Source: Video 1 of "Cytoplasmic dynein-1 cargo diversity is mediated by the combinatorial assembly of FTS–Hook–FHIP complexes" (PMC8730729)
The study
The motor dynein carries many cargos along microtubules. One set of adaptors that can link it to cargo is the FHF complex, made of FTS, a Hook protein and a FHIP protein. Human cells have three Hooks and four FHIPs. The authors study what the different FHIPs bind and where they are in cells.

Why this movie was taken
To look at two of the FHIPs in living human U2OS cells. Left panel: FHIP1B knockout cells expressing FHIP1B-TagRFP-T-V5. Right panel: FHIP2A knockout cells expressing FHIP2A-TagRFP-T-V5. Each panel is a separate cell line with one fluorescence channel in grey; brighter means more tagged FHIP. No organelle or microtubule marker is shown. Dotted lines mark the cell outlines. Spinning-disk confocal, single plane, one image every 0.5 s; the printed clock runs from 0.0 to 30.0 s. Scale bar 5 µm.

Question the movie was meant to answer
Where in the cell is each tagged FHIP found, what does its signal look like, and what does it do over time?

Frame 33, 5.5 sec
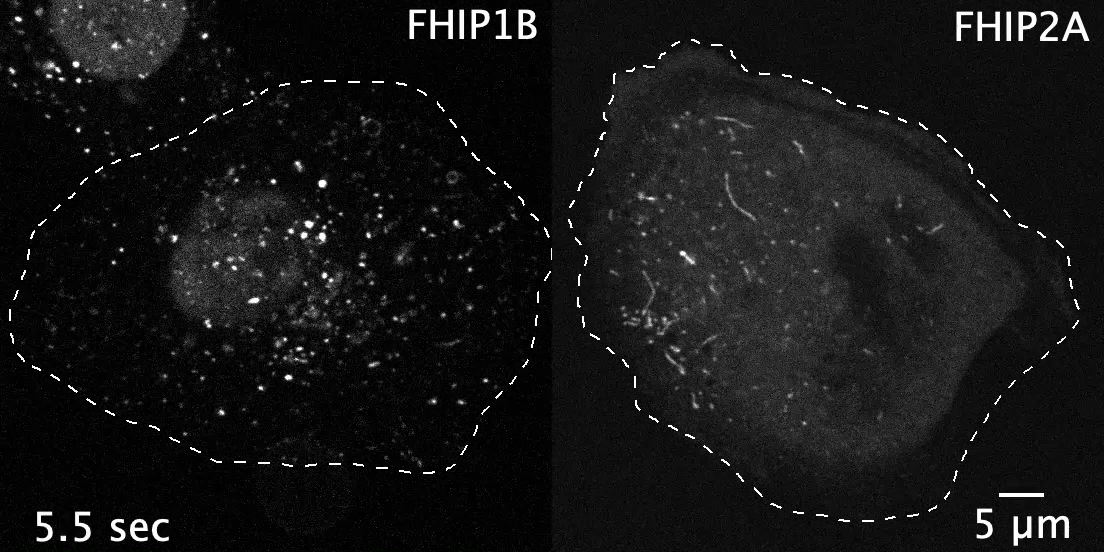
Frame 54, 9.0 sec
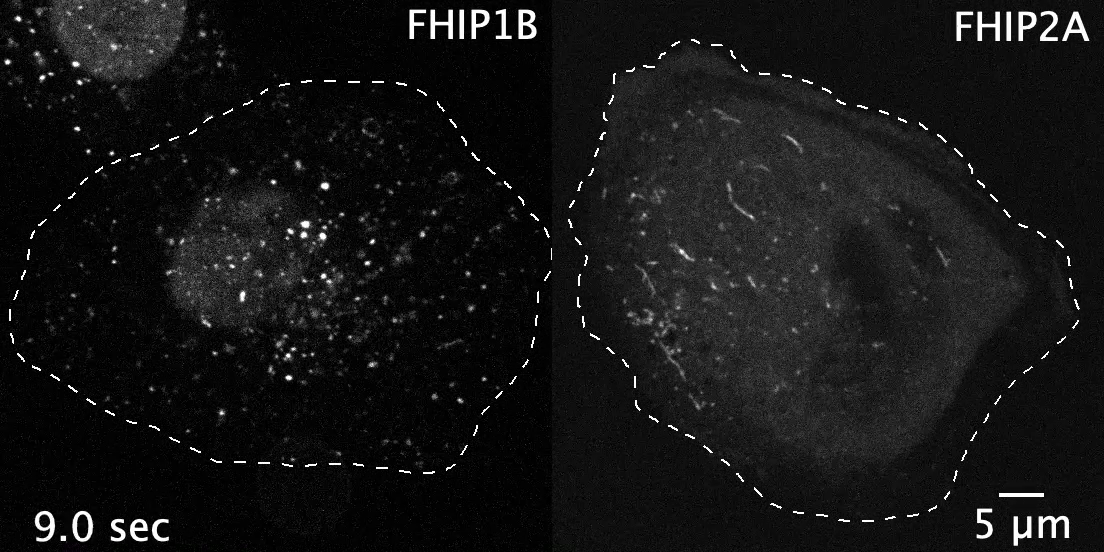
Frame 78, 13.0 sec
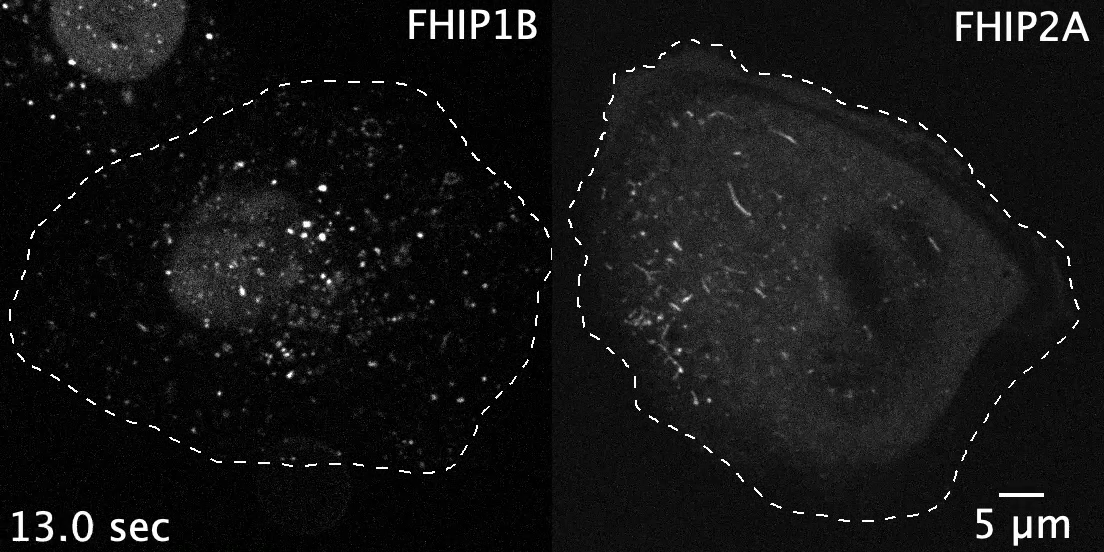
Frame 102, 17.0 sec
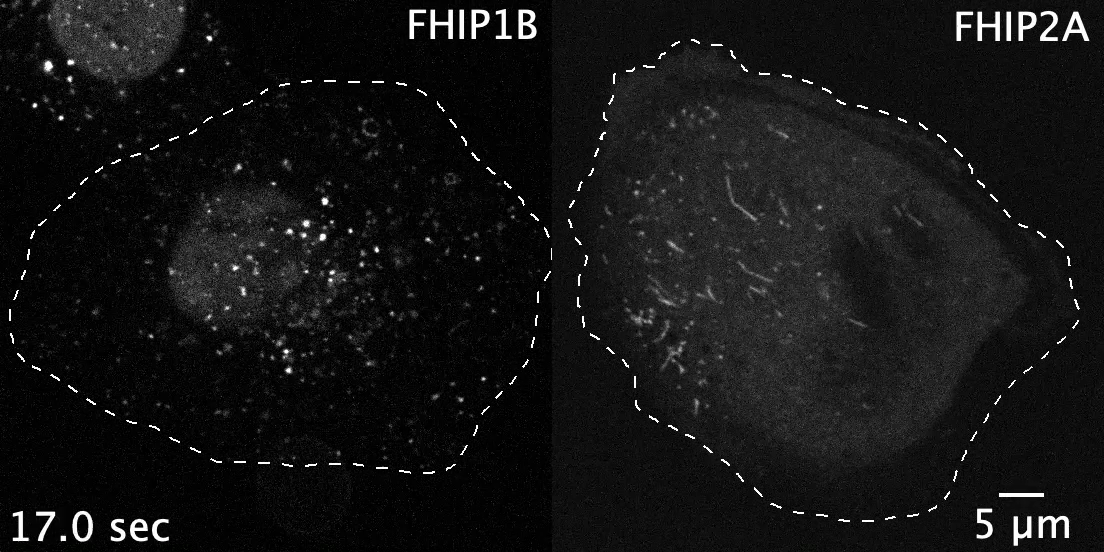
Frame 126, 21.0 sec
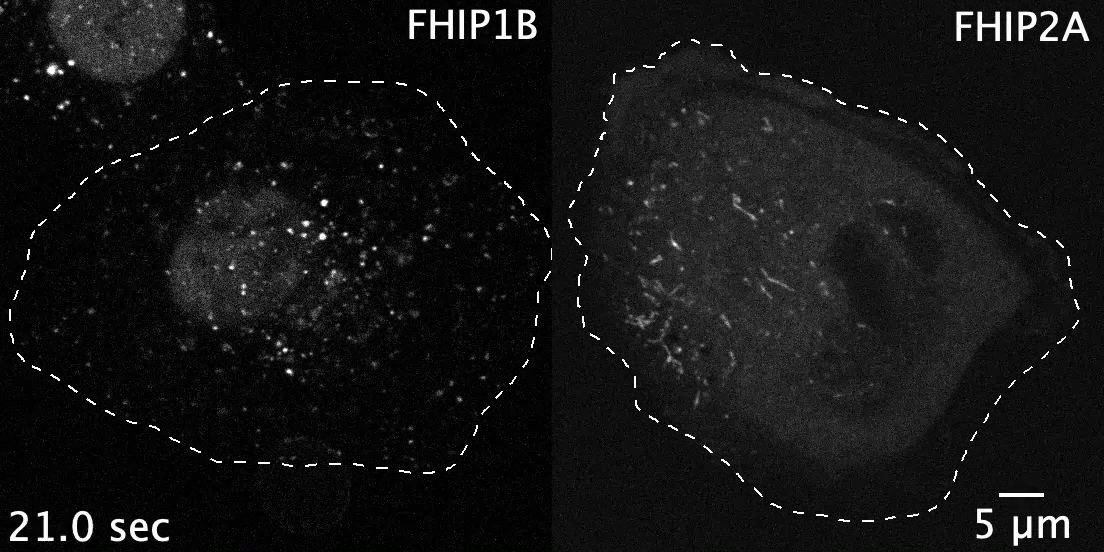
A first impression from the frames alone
Branch, kinks, hairpin hinge and spur recur at about the same point on one FHIP2A tubule. Frames: the Y junction (6-6.5 s), kink (12 s), sharp angle (17 s), hairpin turn (about 20 s), bright outer end (21 s) and new spur (30 s) all fall at nearly the same place, within roughly 0.5-1 µm by eye. The inner end also stays nearly fixed until about 26 s. Both strong shortenings (about 14 s and 21 s) stop near this point, giving a similar minimum length of about 3.3 µm, roughly the distance between the two fixed sites. Inference: the tubule is pinned at two persistent sites and mainly the free outer arm is pulled out, swung and recoiled. The outer site could be a microtubule crossing, an ER or organelle contact, or a stable membrane branch point. The notes describe the shapes separately but not their return to one node.

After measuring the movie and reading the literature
A membrane tubule repeatedly branches near one spot
On one FHIP2A-coated membrane tubule in one cell, four of six short side branches or kinks in 30 s fell within about 0.2 µm of one spot, and the cause, perhaps a crossing microtubule, could not be tested.

The cause could not be tested, because this movie has no microtubule or ER marker, and the one tubulin check available, in video 2, found no excess at junctions in a channel mixed with FHIP2A. What follows concerns one tubule in one cell.

FHIP2A marks thin tubules that the paper assigns to Rab1A-linked ER-to-Golgi traffic. The first reader proposed that on one long tubule a branch, kinks, a hairpin and a spur all return to one node, that the inner end is fixed, and that two pinned sites set a minimum length.

Part of this holds. In 61 distinct images, 4 of 6 spur or kink episodes (3, 6-7, 22.5 and 30 s) leave the same side within a radius of 0.21 µm. Random points on the same paths are that tight in 0.3% of trials, or 1.1% allowing for the best four of six. Drift is at most 0.12 µm. The evidence is thinner than those numbers suggest: I chose the episodes by eye, the 3 s nub touches another tubule, an off-axis test confirms only two of the four, and a strict junction filter only one.

The rest is weaker. The 12 s kink, 16-17 s angle and 20 s hairpin sit about 1 µm further out, and bends are not significantly clustered (p=0.07-0.095). The tubule moves sideways more at the node than along its inner arm. The inner end shifts by over 1 µm even before its late excursion. The two length minima are similar, but one is a folded arm. The 14 s shortening looks real, since signal fell about 15% and length about 40%, although length and signal correlate over the whole movie (r=0.55).

I favour a second track crossing there, since the 6-7 s spur points into a line of puncta and another tubule approaches from the opposite side. But the puncta make no clean runs along it. An ER or exit-site contact, or chance, remains possible.

No other tubule repeated at this precision (0 of 3 movies). In 2 of 3, one tubule each branched repeatedly within a wider region, with drift of about 1 µm in video 2 and a spread of about 2 µm in video 11.

The paper shows kinked and Y-shaped tubules in Figs. 4D and 7A without comment, and keyword searches found no description of branching. Occasional branching of ER-to-Golgi tubules is published. What is left is a modest detail from one tubule, needing fast imaging with unmixed microtubule and ER markers.

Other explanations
1) Chance overlap, passing puncta, or selection by eye (about 20%). For: only 4 episodes; the 3 s nub touches another tubule; stricter filters keep 2 of 4 or 1 of 4. Against: the 6-7 s spur is continuous and bends the tubule into a Y; p=0.011 after choosing 4 of 6.
2) Stable contact or anchor, such as an ER exit site or ER contact (about 20%; untested). For: the spot is re-used after about 15 s without a spur; stationary ERES-anchored elements linked by tubules are described. Against: no fixed bright body seen; lateral SD 1.6 px at the node.
3) Persistent membrane stub on the tubule (about 10%). For: same side each time. Against: no stub visible between episodes, and the site stays fixed while both ends move.
4) Two-site pinning with a length floor, as the reader proposed (below 10%, overlaps 2). Against: inner end moves over 1 µm, 1 of 2 minima is a fold, and the outer end does not stop at the node.

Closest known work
Nearest opened: PMC4021352 (Brown 2014; passages read): ER-to-Golgi tubules are short (<5 µm), highly motile and occasionally branched, more so after dynein depletion. Same kind of carrier and branching. Left as new: repeated branching of one tubule near one fixed spot, seen in 1 tubule.
PMC6182704 (review; passages read): stationary ERES-anchored elements joined by dynamic Rab1 tubules; no repeated branch point found in the passages.
PMC7090928 (passages read): membrane tubes extend and retract with kinesin or growing microtubule tips, and a modelled tube retracts to its next bound site; giant vesicles, not ERGIC tubules.
PMC8750537 (passages read): long RAB1 carriers after Arp2/3 inhibition; no branch nodes found.
PMC8316374 (not opened, opening): ER contact restricts endolysosome motility; analogy only.
Pausing and switching at microtubule crossings is established knowledge; the search did not return a test on tubules.

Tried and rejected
Whole-interior junction recurrence in the main movie: 39 pairs against 9.6 expected within 1.5 px (p<1/300), rejected as proof of return because it counts persistence within an episode and static apposed objects. Off-axis maps missed the 3 s and 22.5 s spurs; signal at 6-7 µm along the path is a nearby punctum and inner-end swelling. Tubulin at video 2 junctions: no excess, but channels mixed. Loss of focus rejected for the 14 s shortening only. Not run: the clustering test without the 3 s nub, and a blind listing of all spurs.

